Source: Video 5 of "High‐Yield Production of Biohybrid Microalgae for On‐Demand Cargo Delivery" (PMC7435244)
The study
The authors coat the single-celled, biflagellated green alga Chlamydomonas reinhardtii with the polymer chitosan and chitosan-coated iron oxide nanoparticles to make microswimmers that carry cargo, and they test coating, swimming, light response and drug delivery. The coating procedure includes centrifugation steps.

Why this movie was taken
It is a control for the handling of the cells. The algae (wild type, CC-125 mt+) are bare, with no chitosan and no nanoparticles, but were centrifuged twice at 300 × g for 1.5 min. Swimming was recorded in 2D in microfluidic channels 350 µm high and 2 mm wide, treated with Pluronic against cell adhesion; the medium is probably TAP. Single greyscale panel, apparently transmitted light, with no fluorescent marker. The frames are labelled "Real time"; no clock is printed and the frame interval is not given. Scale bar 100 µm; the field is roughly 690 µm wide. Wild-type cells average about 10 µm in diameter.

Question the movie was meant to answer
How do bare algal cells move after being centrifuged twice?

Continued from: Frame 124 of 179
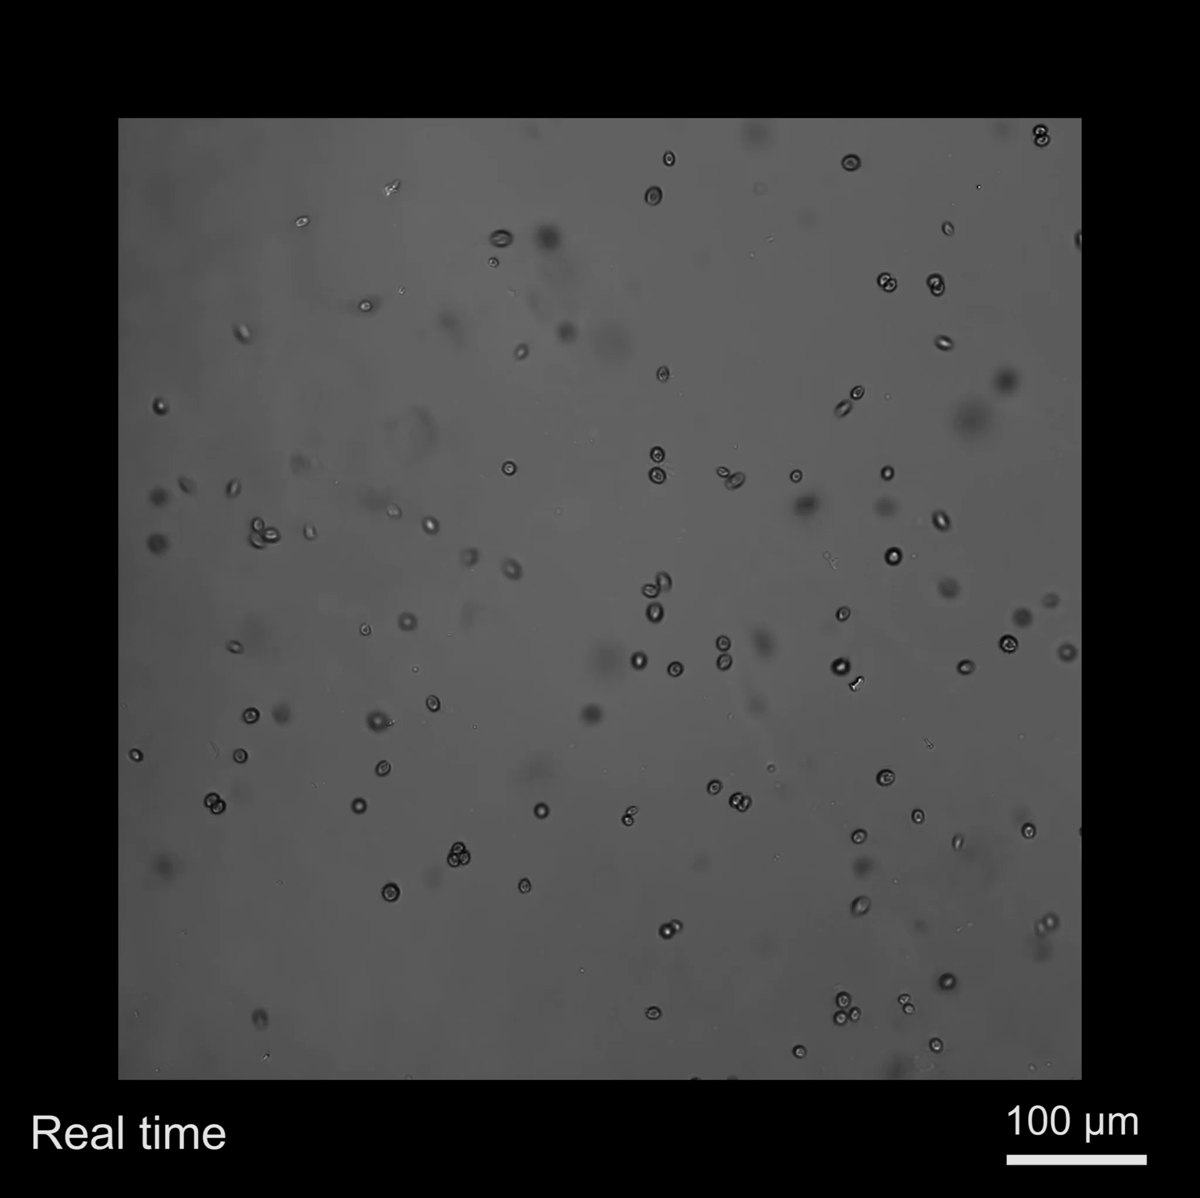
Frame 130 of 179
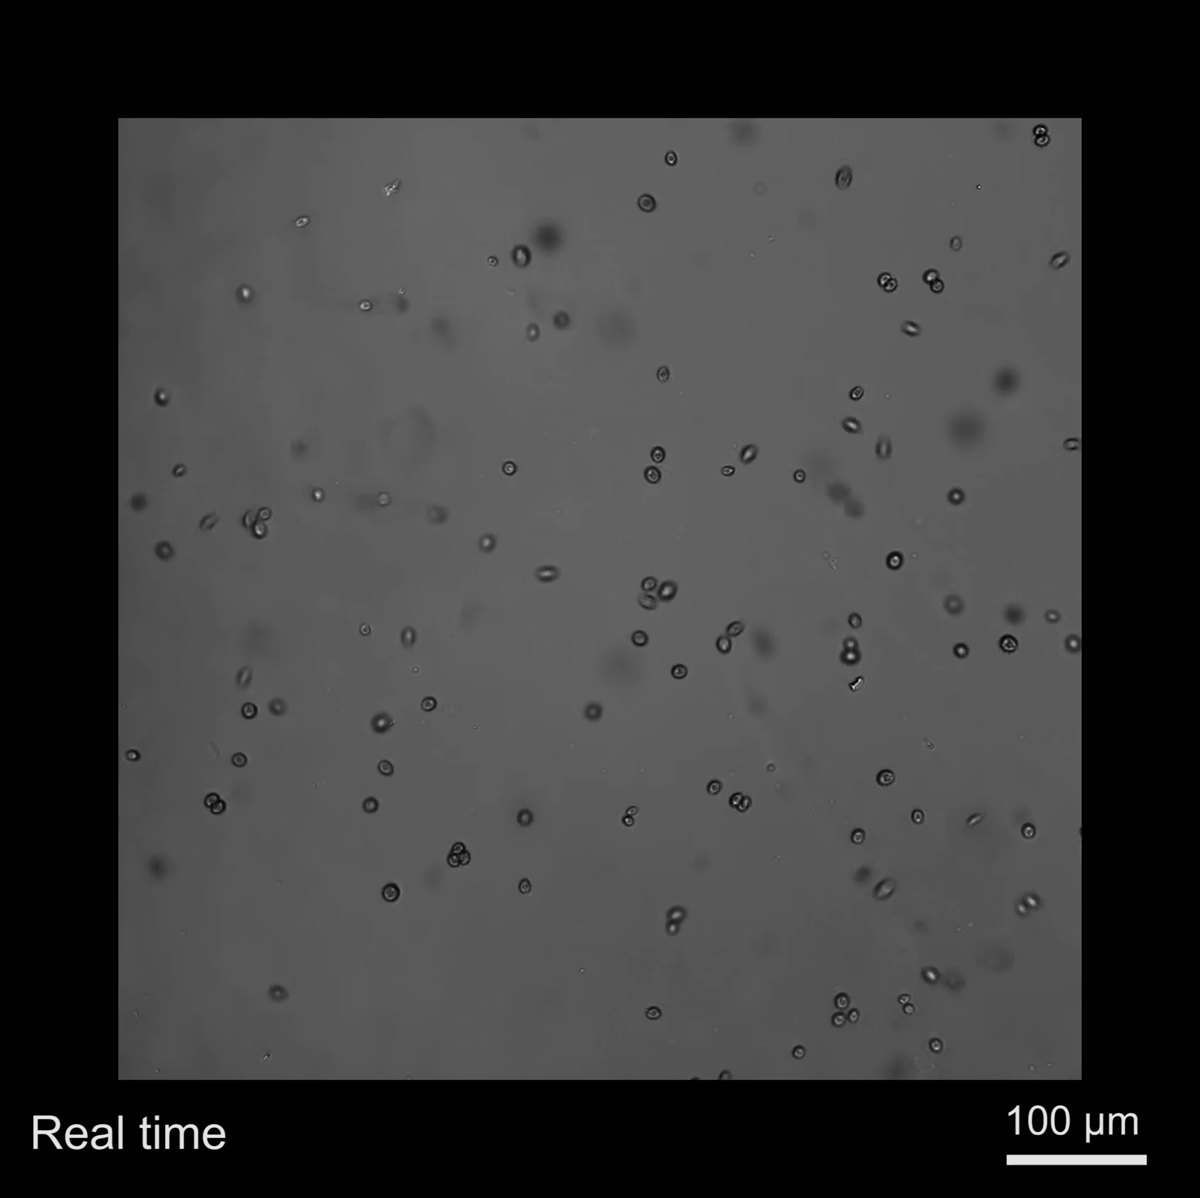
The third cell near the central rotor keeps swimming: it travels about 18 µm, crosses the rotor and emerges on its other flank. The rotor is barely affected. Its outer cell still swings about 130° while the partner shifts roughly 4 µm, so the newcomer probably passed at a different depth.

Groups that move together need not be attached. A pair near the edge of the field travels about 20 µm still joined, which suggests flagellar forces that are reasonably balanced and no anchor. The two cells that had just converged beside the rotor stay about 13 µm apart while shifting about 12 µm and changing their alignment; they met by independent swimming, so contact is unproven. The motile trio advances about 9 µm while turning a further 65° or so in the same in-plane sense.

A swimmer leaves a nearly still cell by about 22 µm, while another follows a short arc, passing from oval to round to oval, consistent with a helical path. Free cells reach about 29 µm on unrelated headings, and the compact trio stays fixed, so partial motility persists undiminished.

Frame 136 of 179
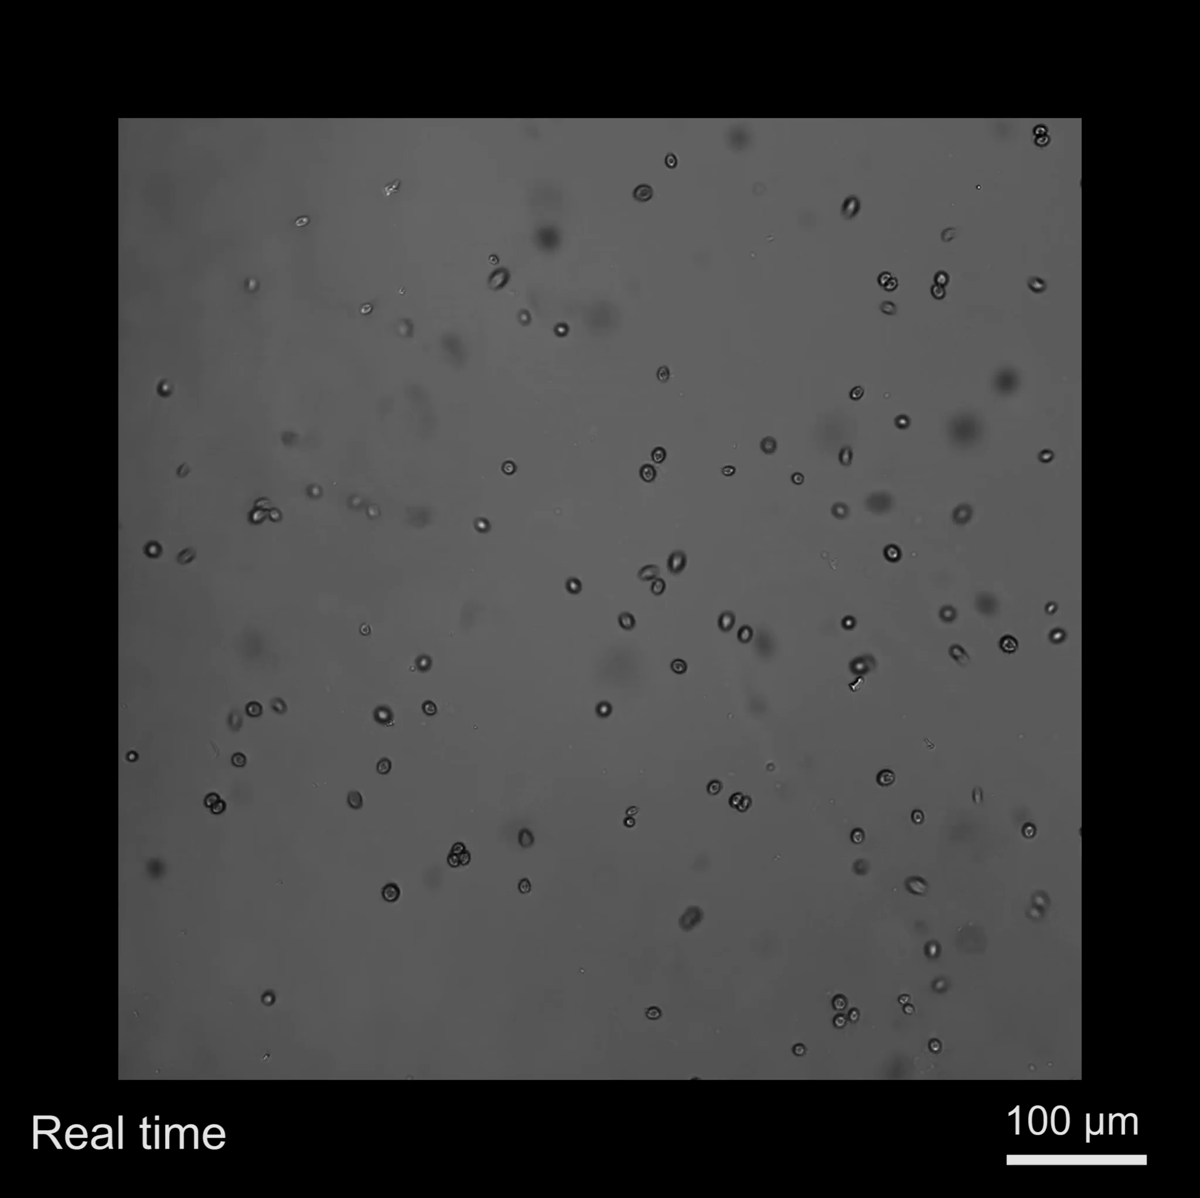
The two cells lying side by side near the rotor keep close company without showing that they are joined. Their line of centres turns nearly 90° while their midpoint advances only about 8 µm, but each cell also changes its own orientation separately. Two independent swimmers curving past each other would look like this as readily as an attached pair. The rotor itself is steady: its outer cell swings about 140° in the usual sense around a partner shifting about 6 µm, while the neighbouring third cell swims off by about 22 µm.

At another depth, two blurred cells overlap, then separate to about 28 µm, one coming nearer to focus; they were probably crossing. One swimmer changes from oval to nearly round over about 16 µm, consistent with pitching toward the channel depth.

Free cells still reach about 29–32 µm on unrelated headings while the compact trio stays fixed, so I see no decline in motility.

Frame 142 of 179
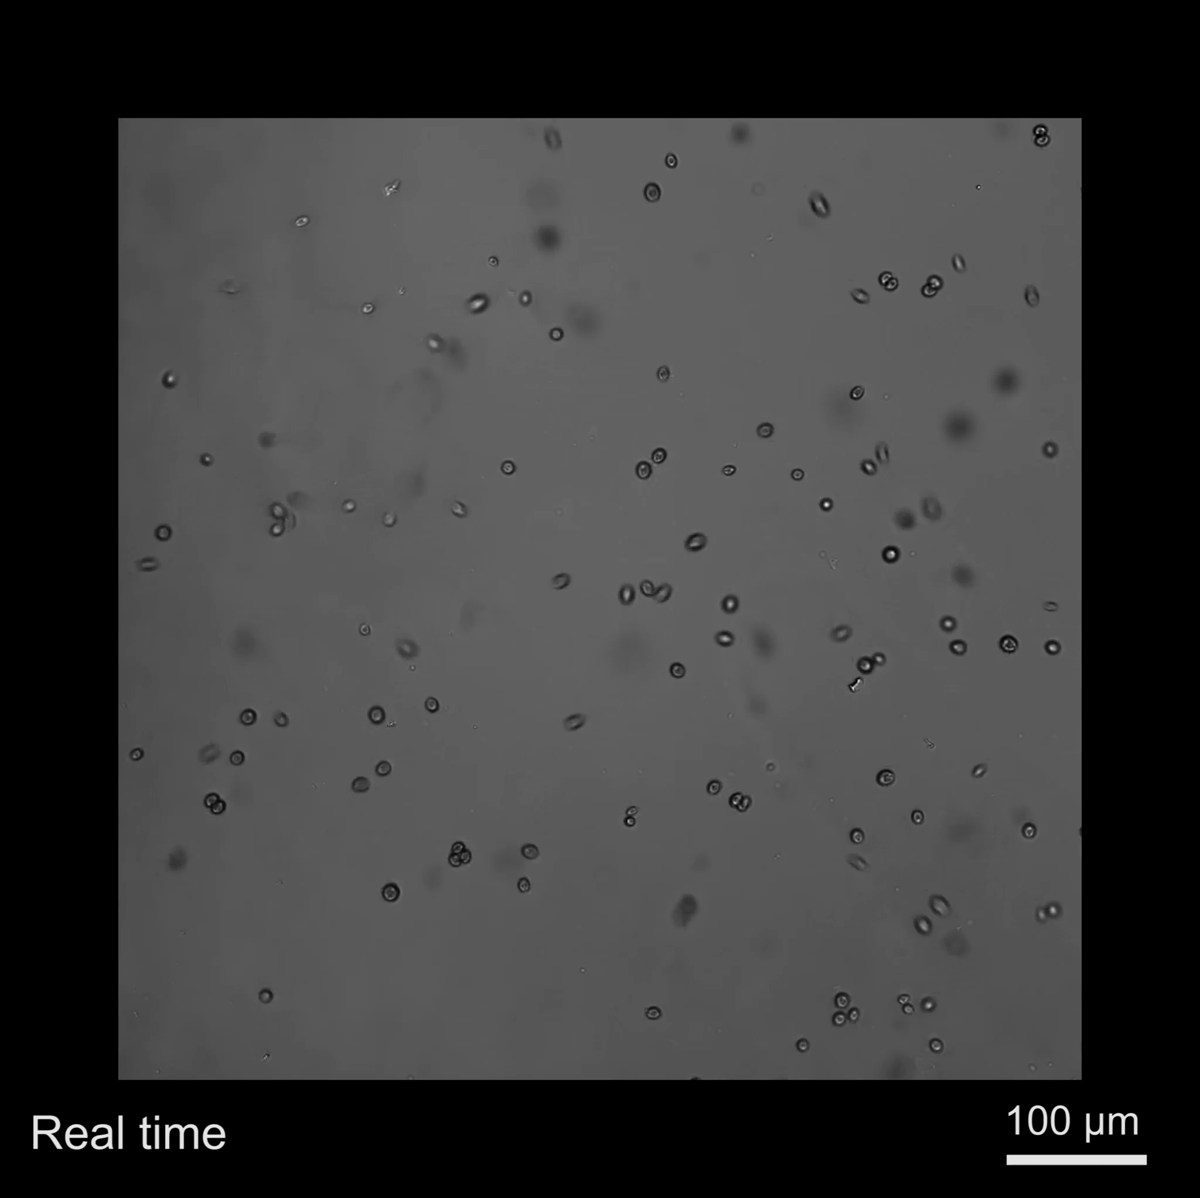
The two close neighbours beside the rotor now part to about 25 µm, so they were independent swimmers at close range or only briefly in contact. The rotor itself stays intact. Its outer cell swings another 140° or so in the usual sense around a partner shifting about 7 µm, while the third cell leaves by about 20 µm and a different swimmer approaches.

Independent swimming also creates new close neighbours: two separate couples of free cells converge from nearly 50 µm to about 14 and 18 µm.

One cell that advances only about 9 µm changes from round to a sideways oval, and a faster one does the same over about 22 µm. Both probably tip from the depth axis into the plane.

The fastest free cells cover about 27–30 µm. The motile trio advances about 13 µm while the compact trio stays fixed, so partial motility shows no decline.

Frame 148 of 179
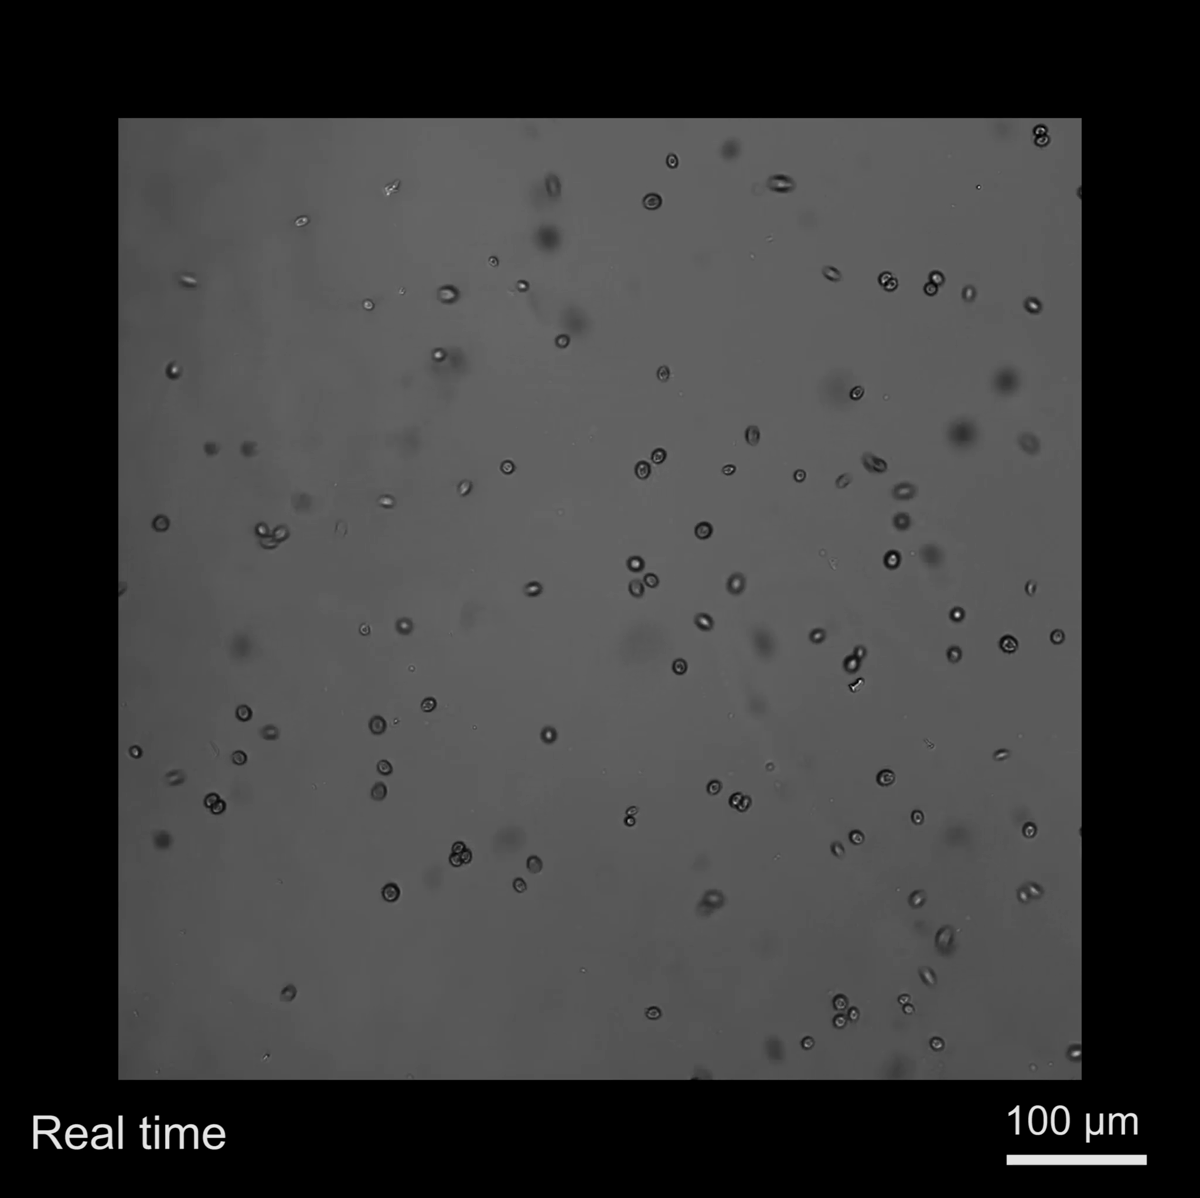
The encounters just noted turn out differently, which fits cells steering independently rather than clumping. One converging couple closes from about 14 µm to full overlap; the cells may be touching or crossing at different depths. The other two swim past each other on nearly opposite headings, about 25 and 19 µm, and end about 36 µm apart. The swimmer approaching the rotor skirts its side by about 22 µm. The rotor's outer cell still swings about 140° in the usual sense around a partner shifting about 7 µm, so the newcomer is probably at another depth.

The motile trio closes a loop. It is back within about 2 µm of where it was at frame 121, having turned once clockwise in the plane with its cells in the same order, so it circles as one rigid body on a path about 18 µm across. Combined thrust that misses the group's centre of drag would explain this. A different pair travels about 18 µm still joined.

Two swimmers go from oval to round over about 20 and 10 µm; both probably pitch toward the channel depth, hiding part of their speed. The fastest free cells cover 31–36 µm, while the compact trio and several still pairs stay fixed: partial motility, without visible decline.

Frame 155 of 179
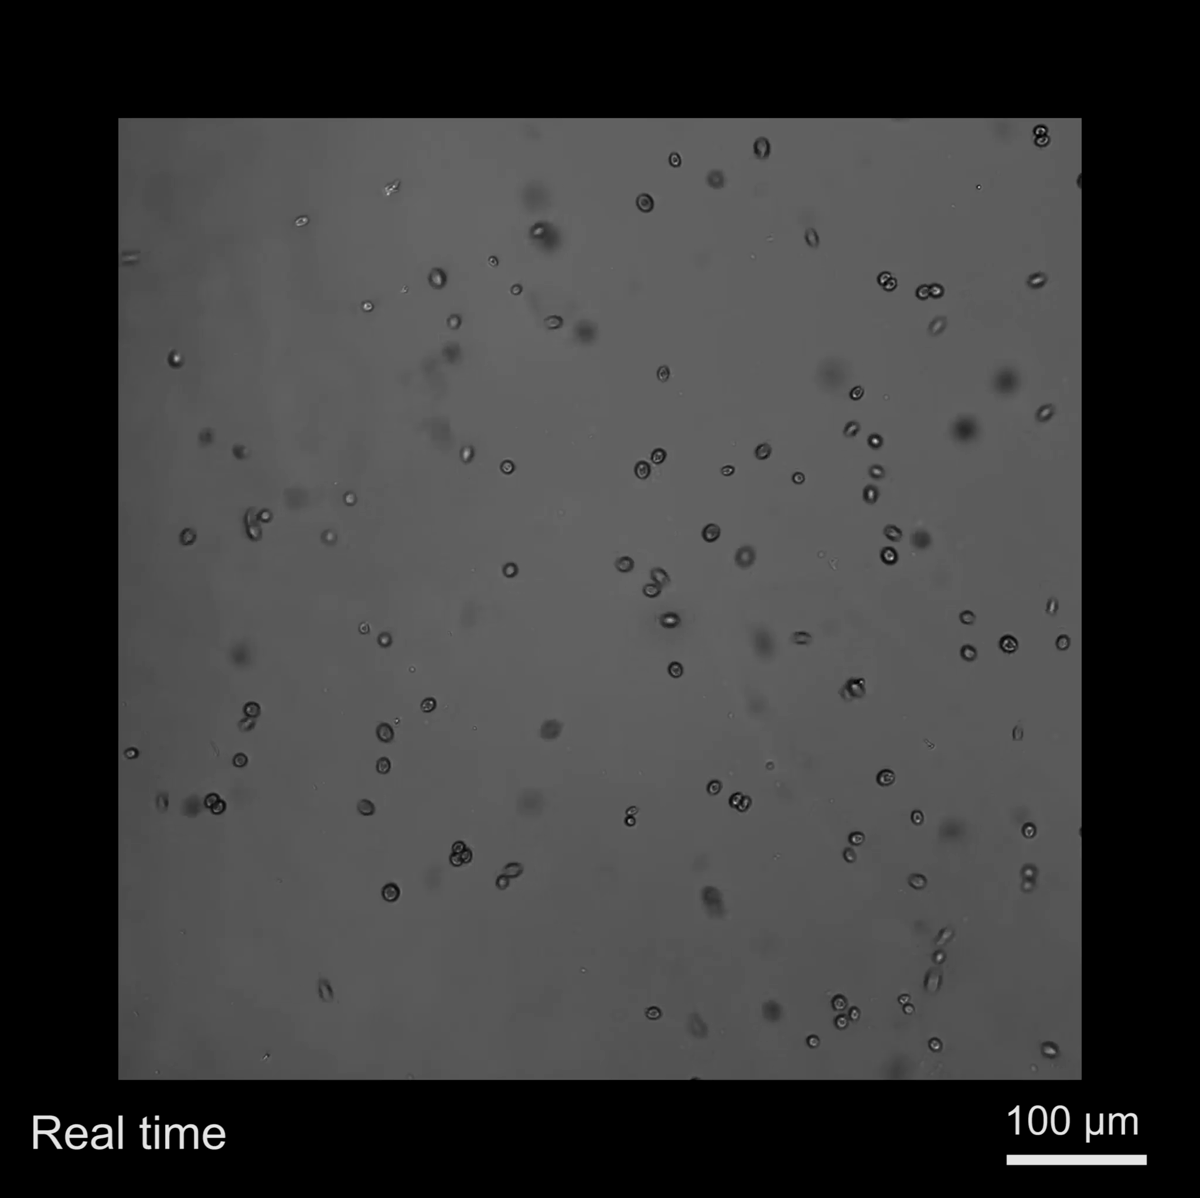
The swimmers resolve last note's open encounter: the fully overlapped couple comes apart to about 18 µm, so they were crossing or only briefly in contact. Just beside them, two cells approach from opposite sides, covering about 25 and 23 µm, and end about 16 µm apart, so the four cells now lined up there came together by independent swimming.

Torque remains steady in the rotor. Its outer cell swings about 155° in the usual sense, close to the earlier rate per frame, around a partner shifting about 7 µm. A slower pair turns roughly 55° while its midpoint moves only about 6 µm, so at least one member is probably beating. The motile trio advances about 14 µm, still together.

One free cell covers about 44 µm over these seven frames, at least matching earlier speeds. Another follows a tight curve, its long axis turning with it, which fits part of a helix. The compact trio stays fixed: motility remains partial but shows no decline.

